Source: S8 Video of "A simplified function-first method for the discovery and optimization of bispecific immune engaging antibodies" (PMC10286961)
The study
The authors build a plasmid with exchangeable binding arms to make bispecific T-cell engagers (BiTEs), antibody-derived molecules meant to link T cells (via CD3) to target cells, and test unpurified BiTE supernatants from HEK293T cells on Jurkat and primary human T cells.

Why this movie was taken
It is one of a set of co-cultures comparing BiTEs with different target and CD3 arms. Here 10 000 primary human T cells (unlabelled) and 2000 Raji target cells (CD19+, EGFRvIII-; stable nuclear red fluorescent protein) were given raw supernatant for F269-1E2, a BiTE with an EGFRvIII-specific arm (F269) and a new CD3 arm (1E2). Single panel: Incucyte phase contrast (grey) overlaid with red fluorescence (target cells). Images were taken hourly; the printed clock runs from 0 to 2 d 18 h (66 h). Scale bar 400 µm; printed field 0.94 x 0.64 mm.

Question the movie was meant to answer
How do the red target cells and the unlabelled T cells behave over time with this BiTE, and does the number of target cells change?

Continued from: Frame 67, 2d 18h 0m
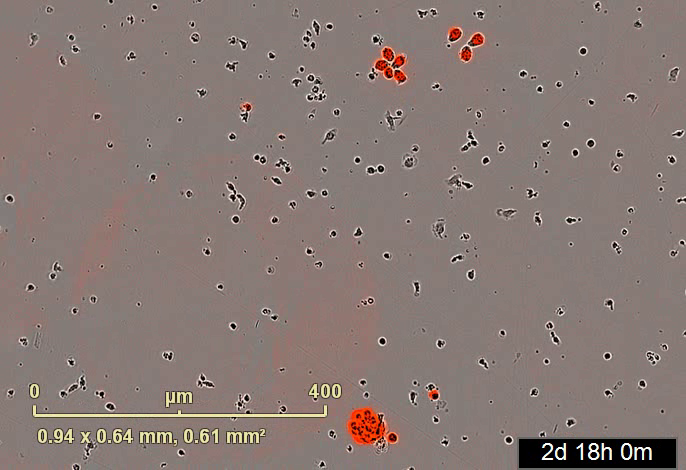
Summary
A BiTE should activate T cells only while bridging CD3 to its target antigen; for another CD3 bispecific, such cross-linking was required for killing (PMC9458754). Raji cells lack EGFRvIII, so F269-1E2 should leave them untouched unless its CD3 arm, or something else in the supernatant, activates T cells alone. Raji cells behaved largely as untouched cells. About ten at the start became about twelve by 9 hours and sixteen by 18 hours, through visible divisions, with 17–19 hours between divisions in two families. From about 21 hours their clumps, held together by adhesion and probably growing clonally, drifted in and out of view, so local counts stopped measuring survival. Division continued: two Raji cells became four by 43 hours, and rounded cells beside or among these daughters probably divided again at 56–57 hours. T cells crawled and touched Raji cells, mostly reversibly, and stayed small and dispersed; one little unlabelled group was present from the start and did not keep growing. Exceptions were few: one small Raji cell lost its nuclear protein abruptly at 35–36 hours after about 20 hours of contact with unlabelled cells, another lost over half of its signal at 64–66 hours, and a crowded one was lost from view. The field ended with roughly twenty-five or more Raji cells.

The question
Partly answered. Raji cells divide and persist with bright nuclear protein while T cells scan them without growing clusters or widespread visible killing. The 0, 9 and 18 hour frames show the early rise, 42–43 and 56–57 hours the late divisions, and 66 hours the surviving cells. Visible Raji number rises about two- to threefold overall, but this is not a growth rate, because whole clumps entered and left (21–24, 28–40, 47–56 and 61–65 hours).

The companion movies help. With the same BiTE on EGFRvIII-positive U87 cells, target fluorescence falls by about 80% and large T-cell clusters form, so this BiTE design can trigger killing. With CD19-OKT3 on Raji, T cells build thick mixed clusters on the Raji clumps, which is not seen here, although Raji signal is not cleared from that imaged field either. With F269-OKT3 on Raji, target signal grows about fourteenfold. One result limits the conclusion: CD19-1E2, which does have its antigen on Raji, also gives no response (its authors' title, and dispersed T cells with growing Raji clumps). Raji survival here therefore fits missing EGFRvIII, but 1E2-based BiTEs may also be weak against Raji. A no-BiTE control and EGFRvIII-expressing Raji cells would settle this.

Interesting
1. Raji aggregates travel hundreds of micrometres intact (21–23 and 36–38 hours). Raji cells probably adhere more strongly to each other than to the plate, and drift moves them. I am fairly sure of the cohesion, less of the cause. Blocking LFA-1/ICAM-1 would test the adhesion; imaging without plate movement, or whole-well imaging, would test the drift.

2. Slender cells, probably T cells, press on Raji clumps for hours (32–35 and 61–66 hours) without visible killing. This could be ordinary adhesion or scanning without a lytic synapse. Contact is clear; cell identity and meaning are uncertain. CD3 labelling, a calcium reporter and a no-BiTE control would separate these.

3. Two Raji cells lost nuclear protein after long contact with unlabelled cells (35–36 and 64–66 hours). In the first, the signal was steady for 35 hours and then collapsed within one, and the fleck stayed beside grainy material. Occasional alloreactive killing, engulfment by a phagocyte or spontaneous death are possible; I am fairly sure of the losses, not of the cause. A caspase-3/7 dye, Raji cells alone, a perforin inhibitor and a CD14 label would help.

